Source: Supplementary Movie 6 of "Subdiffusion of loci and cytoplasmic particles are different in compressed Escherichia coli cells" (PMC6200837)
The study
The authors trap E. coli under a collapsible PDMS microfluidic valve, which presses the cells against a glass bottom, and track fluorescent DNA loci or cytoplasmic particles shortly after pressure is applied.

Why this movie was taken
It is a control for the effect of compression on the cells. The strain is CJW4617 (derived from MG1655), which makes GFP-µNS cytoplasmic particles; synthesis was induced with IPTG for 2 h at 30 °C in M9-glycerol medium with casamino acids, then the IPTG was washed out. The same spot had just been imaged for 100 s at 10 psi (Movie 5). Pressure was then lowered to about 5 psi, to keep the cells lightly trapped while restoring their contact with the medium. Single bright-field view, so the GFP particles are not reported here. Total about 5 h; frame interval and scale not stated; no clock or scale bar is visible in the frames supplied.

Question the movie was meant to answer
What is the state of the cells in the hours after the 10 psi compression is reduced?

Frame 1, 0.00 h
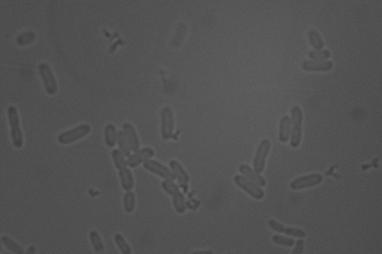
These are Escherichia coli cells, rods whose peptidoglycan wall, tensed by turgor, holds their shape around a crowded cytoplasm. In growing E. coli, MreB-guided synthesis inserts new wall along the flanks so that the rod lengthens at nearly constant width, and FtsZ then directs constriction at midcell. This strain also carries GFP-µNS particles, which bright field does not report. The cells have just been pressed at 10 psi, and the valve now holds them lightly at about 5 psi, with medium able to reach them again. The coming hours test whether the envelope, metabolism and division machinery still work: live cells should elongate and divide, while damaged ones should stall, or lose contents and fade.

At this moment most cells are intact, smooth-edged rods, darker than the medium because their dense cytoplasm refracts light more, so compression has not burst them wholesale. Several are waisted at midcell or sit end to end, as in the rod near the left edge and the chain in the central cluster; they were probably dividing before or during the squeeze. A few are paler, including broad rods in that cluster, perhaps flattened, leaky or merely out of focus. One frame shows integrity, but cannot show viability.

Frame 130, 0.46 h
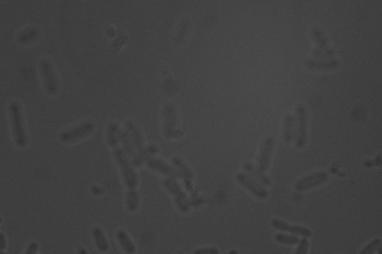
The trapped cells hold their structure, and at least one is already growing, slowly, in this first half hour. The lowest rod of the upper-right group lengthens by about 5%, whereas the slanting rod beside the central cluster and the pale rod near the top show no change that stands out from measurement error. The other isolated rods gain at most a few percent, which is hard to trust in this view. No division completes and no cell visibly bursts or collapses, so the walls still bear the load. The waisted rod near the left edge has not separated.

A 90-minute doubling time would have added nearly a quarter, so wall synthesis is running well below that in every rod that can be followed. A recovery lag, adjustment after IPTG washout, lingering mechanical stress or lasting damage could each explain it.

The paler look of the cells at the end is defocus, since the debris blurs too, and is not evidence of leakage. Debris and cells move together by a small amount, so the shifts at the lower edge are drift of the field and focus, not cells escaping the trap.

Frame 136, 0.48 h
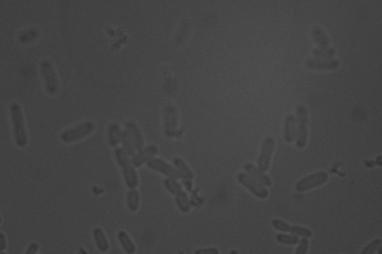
The cells show no biological change over this interval of about a minute. Even E. coli doubling every hour would lengthen by only about 1% in that time, so the lack of visible elongation here says nothing about how fast they are growing.

Sharper focus shows the cells' state better. The rods keep continuous, smooth outlines and regain contrast along with the debris, so their envelopes still enclose dense cytoplasm, and their earlier paleness was indeed optical. In the central cluster, the long chain resolves into cells joined at narrow junctions, and the pair beside the debris is clearly indented. These look like division sites at or near separation, but none deepens here, so whether FtsZ-driven constriction is active remains unknown.

Short rods now emerge in the central and right-hand clusters where only a dark end stood out before. They probably lie tilted or at a slightly different height, and are not newborn cells.

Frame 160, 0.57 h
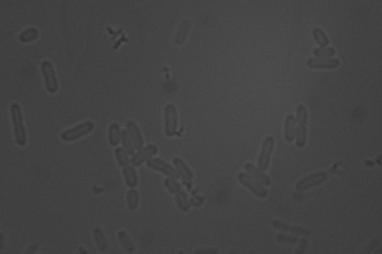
The cells hold steady over these five minutes: no rod measurably lengthens, separates or bursts. At a doubling time near an hour, five minutes would add only about 6% to a rod's length, close to what this view can resolve. At the slow rate of the fastest rod so far it would be about 1%, so this interval cannot tell growing rods from idle ones.

The lower cells grow pale while those near the top gain crisp edges. This contrast rises and falls within minutes and nearby debris sharpens too, so it reflects focus, not cytoplasm leaking out and returning.

Sharper edges show a waist in the rod at the left edge, a midcell notch in the longer rod of the right-hand pair, and a clearer junction in the central chain. These are probably division sites that already existed. Without progressive narrowing, they could be stalled septa or slowly active ones, so whether division is under way remains open.

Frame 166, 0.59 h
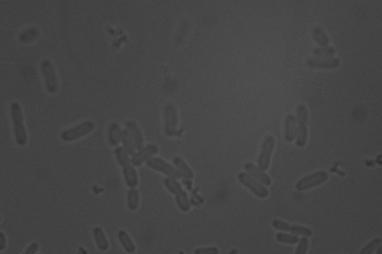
The cells do not visibly grow, divide or lyse over this minute or so. An unchanged length is expected over such a short time even in healthy E. coli, so it says nothing new about how fast they are growing.

The cells near the lower edge do give better evidence of their condition. As they return to focus, they show smooth, closed outlines and dense interiors, so these rods have also kept their envelopes and cytoplasm since the 10 psi squeeze. In the lower right group, two rods meet end to end at a slight angle and are probably sisters from a recent division, though that division was not seen here. The right-hand pair keeps its midcell notch without measurable deepening.

The lower cells reappear in the same places, so their coming and going is a matter of focus, and the light trapping seems to hold them.

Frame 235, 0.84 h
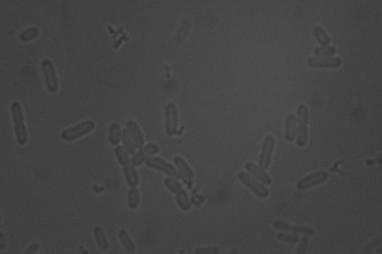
The cells are growing, but slowly and unequally. Over these 15 minutes the slanting rod beside the central cluster adds about 3%, and the lowest rod of the upper-right group a few percent. Since the start that upper-right rod has gained about 12% and the slanting rod about 5%, with errors near 1%, so both are inserting new wall. The upper-right rod would double in roughly five hours at this rate. The left-edge rod and the one beside the debris on the right keep their lengths, as do the upright rod and the short cell at upper left, to within about 2 to 4%.

These cells are far from fast growth, because over the whole 50 minutes even a two-hour doubling time should have added about a third. A recovery lag that differs between cells, low nutrients under the valve, or damage in some of them could explain the spread.

No division completes. The midcell notch in the right-hand pair and the junctions in the central chain persist without measurable narrowing, which fits slow or stalled septation, or daughters already closed but held together. The envelopes stay smooth and closed, with no visible lysis. The rounding of the small cell in the central cluster comes and goes with focus, so it is not a division.

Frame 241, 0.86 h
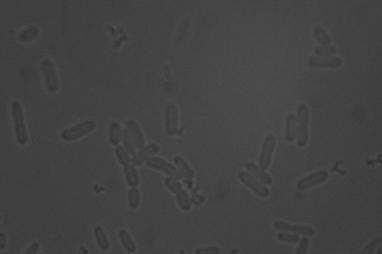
The cells do not measurably grow, divide or lyse over this minute, which is too short to test how fast they are growing. Their outlines stay closed and their interiors dense as focus shifts, so the envelopes still hold.

The change in focus does show how well the division sites can be seen. The midcell notch in the longer rod of the right-hand pair nearly vanishes, while the small round cell in the central cluster joins its neighbour into one slanting rod. A constricting septum would not be expected to reopen within a minute, so these changes are optical. The notch has now appeared at the same midcell position in each sharp view since 0.57 h, so it probably marks a real but still shallow constriction that slight blur hides. The round cell has no such record and is better read as the visible end of a tilted rod. The junction above the lowest cell of the central chain stays narrow throughout, so it is probably a late or completed septum.

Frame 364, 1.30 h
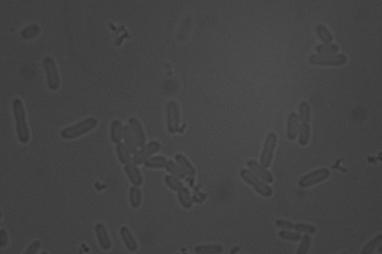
The cells are alive and dividing: at least two rods build what look like complete or nearly complete septa over these 26 minutes. The longer rod of the right-hand pair narrows at midcell until two rounded halves lie end to end. In the central cluster, a single long rod becomes two cells meeting at a kink, as daughters often do when they lose their rigid connection. The daughter nearer the cluster's centre swings by roughly 20 to 25° about that junction, steadily across the interval, which a focus change would not produce. The middle cell of the central chain also starts to tilt. The left-edge rod shows its waist in several views.

FtsZ-guided septal wall synthesis is therefore probably working, which requires energy and precursors. Elongation is modest and uneven: the slanting rod left of the cluster gains about 6% and the lowest rod of the upper-right group about 8%, while the rod beside the right-hand debris does not change. These gains suggest doubling in roughly four to six hours.

No cell visibly lyses.

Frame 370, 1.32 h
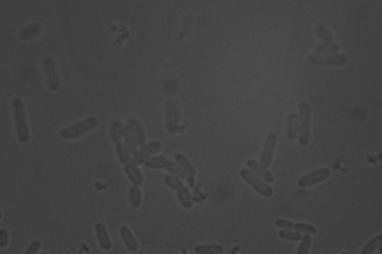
The cells make no visible step in growth or division over this minute, which is too short for measurable elongation, but the interval tests which septa are easy to see. The two daughters at the kink beside the central debris keep a distinct junction and angle as focus shifts, as does the lowest cell of the central chain, so these sites are probably late or completed divisions. Sisters also still meet end to end in the lower right group.

The longer rod of the right-hand pair instead looks continuous again, and the left-edge waist fades. Septal wall does not reopen within a minute, and these cells are blurring, so defocus probably hides constrictions that are there. That the right-hand junction can be hidden this way means its two halves still lie close together and in line, so closure of its septum is not proven.

The clearest evidence for active division is therefore the kinked pair, whose daughters have also swung apart. No cell visibly lyses.

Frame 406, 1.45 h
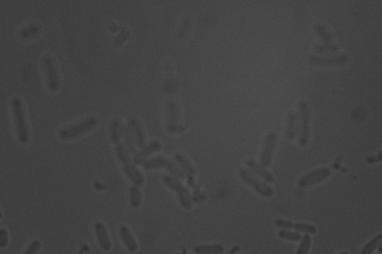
The cells show no measurable growth, completed division or lysis over these eight minutes. A one-hour doubling time would have added nearly 10%, whereas the four-to-six-hour doubling of the faster rods adds only 2 to 3%, which this blurred view cannot resolve. The interval therefore fits continued slow growth without testing it.

The division sites are a little better supported. When focus sharpens partway through, the longer rod of the right-hand pair is again notched at midcell, and the left-edge rod shows a faint narrowing, before blurring hides both. Because the notch returns at the same midcell site, it probably marks a real constriction, although I cannot tell its depth or whether FtsZ-driven narrowing is progressing. The kinked pair and the lowest cell of the central chain keep their junctions, fitting late or completed septa.

The cells' fading and darker cores at the end accompany defocus of the debris, so they do not indicate leakage or condensed cytoplasm.

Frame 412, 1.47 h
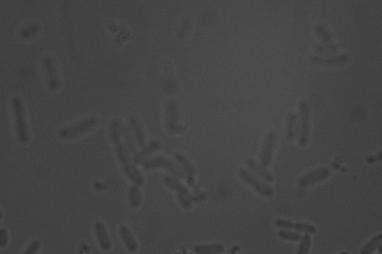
The cells show no measurable growth, completed division or lysis over this minute. Even healthy E. coli doubling every hour would lengthen by only about 1%, so the unchanged rods cannot tell slow growth from arrest. The brief dimming partway through affects cells and medium alike and then reverses, so it reflects illumination, not lost cytoplasm.

The junctions differ in how well they hold up. The lowest cell of the central chain stays set off by a narrow neck, and the kinked pair beside the debris keeps its angle, so both still fit late or completed septa. The upper cells of the chain and the end-to-end rods in the lower right group now look more continuous. Septal wall would not be expected to reopen this fast, so a small focus change probably hides their junctions. The rods remain closed and dense, so their envelopes still appear intact, though this does not show that every cell is alive.

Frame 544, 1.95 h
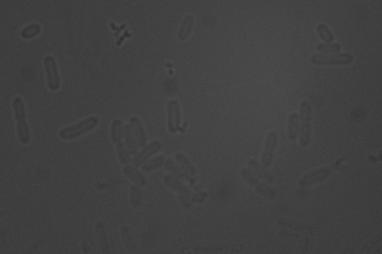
The cells keep growing slowly, and growth is now moving neighbours in the central cluster. The lowest rod of the upper-right group gains about 7%, and the slanting rod beside the cluster about 5% since the sharp view at 1.30 h; both fit doubling in roughly four to seven hours. The left-edge, upright and right-debris rods barely change.

The kinked daughter next to the central debris keeps swinging about its junction, until it slopes the opposite way to its original lie, and the middle cell of the central chain tilts further from the chain's axis. These turns build up over the interval and hold through focus changes, so they are real. Growing, newly separated cells probably push one another within a weak trap.

In the right-hand group, the lowest diagonal rod narrows below its middle and ends as two cells, so another division is probably finishing there. The left-edge rod holds its midcell waist for about 15 minutes, which supports a real constriction, though it does not visibly deepen. The other boundaries in the central chain sharpen together with focus, so they are probably earlier septa.

The near-disappearance of all cells partway through is a focus crossing, because the same closed outlines return; it is not lysis.

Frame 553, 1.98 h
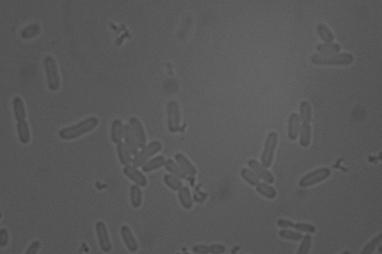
The cells take no visible step in growth over these two minutes, too short to measure. Lower cells that had almost vanished return in place with closed outlines and dense interiors, so their envelopes have held for nearly two hours after the squeeze. The change is focus, not recovery of lost contents.

This view shows several cells at a late stage of division. The left-edge rod is pinched at midcell, the longer rod of the right-hand pair again resolves into two halves, and the lowest diagonal rod of the right-hand group is now clearly two cells. The kinked pair and the end-to-end cells of the lower right group keep distinct junctions. The left-edge waist briefly disappears and returns, so its sharpness here is not new constriction.

Several cells have reached late division although the fastest have lengthened by only about 40% since the squeeze and others by less than 10%. Probably many were already well into their cell cycles when squeezed and have finished those divisions on little new growth. Some septa could still be stalled; further narrowing or separation would settle it.

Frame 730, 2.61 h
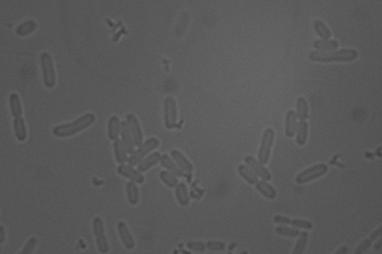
The cells are completing divisions, and some are growing steadily, so at least part of the population is metabolically active after the squeeze. The longer rod of the right-hand pair resolves into two rounded cells, and the left-edge rod pinches to a narrow junction. Both boundaries hold over the last 20 minutes, unlike the earlier waists that came and went with focus. The left of the two rods at the lower edge beneath the cluster lengthens and then also divides at its middle. FtsZ-guided septal synthesis has therefore probably carried on to closure, which needs energy and wall precursors.

Elongation differs between cells. The lowest rod of the upper-right group lengthens by roughly 15% and the slanting rod beside the central cluster by about 7%, which suggests doubling times of about three to six hours. The upright rod at upper left gains only 1 to 3%, and the rods touching debris barely change. Uneven recovery, local nutrient supply or pressure, or cell-cycle stage could explain the spread.

The middle cell of the central chain comes to lie nearly across its axis, as growth and separation keep loosening the cluster. No cell visibly lyses.

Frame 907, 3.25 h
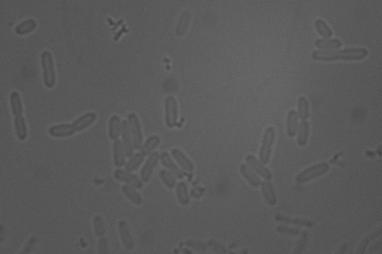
The cells are now growing and dividing more plainly, and growth is beginning to rearrange the cluster. The slanting rod beside it lengthens by roughly a tenth, develops a waist, then becomes two cells meeting at an angle. A long rod inside the cluster also resolves into two end-to-end cells by the end. Unlike the earlier waists, these junctions follow elongation, so flank wall synthesis and FtsZ-guided septation are probably working in sequence. Whether the septa are fully closed is unclear.

The lowest rod of the upper-right group also gains about a tenth and shows a midcell junction. These rates still imply doubling in about four hours, while the left-edge rod barely lengthens, so recovery remains uneven.

Around the cluster, a neighbouring rod swings steeper and the lowest chain cell tilts outward, both progressively. Growing cells probably push them aside, so the valve's grip allows sliding. The lower cells fade through defocus, and none visibly lyses.

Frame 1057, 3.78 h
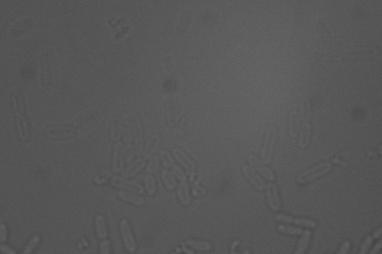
The cells keep growing slowly, and their expansion is still pushing the central cluster apart. The lowest rod of the upper-right group and the angled sister pair beside the cluster each lengthen by about 5 to 8% in the first quarter hour. That would suggest doubling in about two to four hours, though such a short interval leaves this uncertain. The left-edge rod gains little, so growth is still uneven.

The lowest cells of the central chain swing progressively toward horizontal, and by the end the neighbouring rod stands steeper and lies closer to them. This steady rotation fits growing neighbours displacing one another, and shows that light trapping still permits sliding. The angled pair and the end-to-end cells inside the cluster keep their junctions while in focus, supporting late or completed septa; no new division is clear.

Late on, the upper cells nearly vanish and the lower ones show pale interiors. Debris blurs too, so this is defocus, not lysis, but it prevents reliable length or septum readings at the end.

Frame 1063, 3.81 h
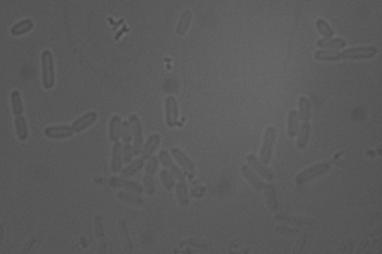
The cells make no measurable growth or division step over these two minutes. At the two-to-four-hour doubling times estimated earlier, they would lengthen by only 1% or less. The upper cells that had nearly vanished return in place with closed outlines and dense interiors, so their envelopes held and the loss of contrast was defocus, as is the lower cells' fading now.

The returning focus gives a useful check on division. The lowest rod of the upper-right group appears as two cells meeting at a narrow, slightly angled junction, and the left-edge pair, the angled sisters beside the cluster and the two halves in the right-hand group keep theirs. These boundaries survive the focus change at the same sites, so they are probably late or completed septa made earlier. By contrast, the upright rod at upper left and the one with debris at its lower end show no clear waist, which fits uneven cell-cycle progress or recovery.

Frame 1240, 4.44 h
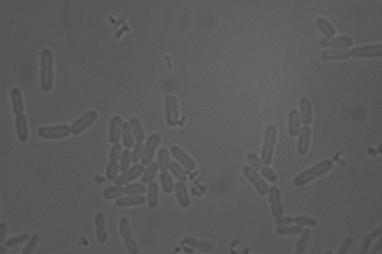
The cells are still growing and dividing more than four hours after the squeeze, and more of them now take part. The angled sisters beside the cluster together lengthen by about 10%, and the upright rod at upper left, which had barely grown until now, also by about 10%, suggesting doubling in roughly four to five hours. The rod with debris at its right tip, which barely grew earlier, also lengthens and develops a midcell waist.

Within the cluster, a rod in the left column becomes two cells and a lower-left rod becomes deeply notched. These boundaries last some 20 minutes despite focus changes, so FtsZ-driven septation is probably the cause. In the right-hand group, a slanting rod also resolves into two cells.

Growth pushes cells outward: the left column buckles, the lowest rod turns horizontal, and the upper-right pair extends beyond view. The rod with debris at its lower end still does not lengthen, so recovery remains uneven.

The short isolated cell at upper left slides lengthwise over a few minutes and is then gone, less than a minute later, while its neighbours stay sharp and still. It kept its dense, closed outline until then and leaves no ghost, so it probably came loose from the light trap and did not lyse.

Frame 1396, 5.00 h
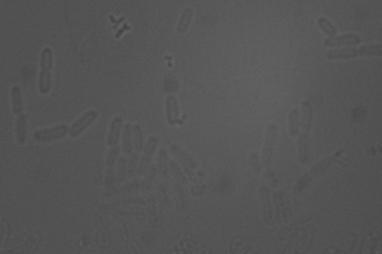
The cells are still elongating and dividing as the movie ends, five hours after the squeeze. The upright rod at upper left gives the clearest sequence: a shallow midcell waist deepens over about half an hour until two halves lie end to end, probably through FtsZ-guided septation. The rod with debris at its right tip likewise pinches into two cells that bend at the junction, and a slanting rod in the upper part of the cluster splits into two short cells. The left-edge pair and the angled sisters each gain about 8 to 9%, again fitting doubling over several hours.

Growth continues to rearrange neighbours, not always smoothly. In the lower right group, which a daughter from the right-hand group had reached, the lower horizontal cell disappears and a second upright one appears beside its neighbour within about 40 seconds, probably the same cell swinging round. A slanting rod from the right-hand group then turns upright over the next few minutes and comes to lie beside that daughter. This is too fast for growth itself; slow growth probably built up a push that was released when cells slipped. The rod with debris at its lower end still does not lengthen and may be dormant or damaged.

Lower cells fade with nearby debris, so this is defocus, not mass lysis. Many cells therefore survived compression able to grow and divide, although not every cell is shown to be viable.

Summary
*E. coli* grows by inserting peptidoglycan along its flanks under turgor, then divides by FtsZ-guided septation. This movie shows the outcomes, not those molecules. At 0.00 h the cells were intact rods after the 10 psi squeeze, several already waisted. Growth was slow but not absent from the start: by 0.84 h the lowest rod of the upper-right group had gained about 12% and the slanting rod beside the central cluster about 5%, while others had hardly changed. Waists that came and went near 0.5–2 h were partly focus effects, but the first clear division, at the kinked pair in the cluster, came between 0.84 and 1.30 h.

By 3.25 h the upper-right rod was roughly 80% longer and jointed at its middle, the slanting rod had become two angled cells, and the long rod of the right-hand pair was two. By 4.44 h late starters were growing too. By 5.00 h the slanting rod's daughters together had about 1.9 times its starting length, and the upright rod at upper left had become two. Growth also pushed clustered cells aside, sometimes in sudden slips.

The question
Many cells are alive, growing and dividing in the hours after pressure is reduced, so the 10 psi compression did not kill the population. The movie answers this clearly for those cells but only partly for the whole population. The best comparison is 0.00 or 0.84 h with 3.25 h for the slanting rod, the right-hand pair and the upper-right group, then 4.44 with 5.00 h for the upright rod. The 1.45 h frame is too blurred to judge septa. No clear lysis appeared. One isolated cell slid away, one rod stayed static, a pale rod near the top also kept its length, and defocus hides lower cells at the end. Without an uncompressed control, slow growth cannot be blamed on compression.

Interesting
1. Cells start growing at different times. The upper-right rod grew from the outset, doubling in about 3.5 h after the first hour. The upright rod at upper left gained only about 15% in the first 3.5 h, then grew at a pace that would double it in about 4.5 h. The rod with debris at its lower end never lengthened. I am confident of the differences, not their cause: uneven damage, local medium supply under the valve and cell-cycle stage are all possible. Viability dyes, fresh medium and uncompressed controls would help.

2. Growth is slow even in the best cells, doubling in roughly 3.5 to 5 h. In other work, *E. coli* held at about 5 psi under PDMS, with pillars limiting the squeeze and flowing LB at 37 °C, grew about as fast as uncompressed cells, but volume growth nearly stopped when the gap was only 0.5 µm (PMC4471898). The gap height, medium exchange or after-effects of the 10 psi squeeze could therefore matter here, as could the IPTG washout. Length tracking at several pressures, with medium flow varied separately, would test this.

3. Sister cells hinge at their junction and neighbours slide. The kinked daughter swung by about 50° in an hour and a half, while in the lower right group cells rearranged within about 40 seconds after hours of slow growth. This suggests that septation loosens the rigid link, and that the light trap resists growth by friction that can give way. The movements are clear, the mechanics probable. Membrane and FtsZ labels, with trap friction varied, could show whether kinking follows septum closure.

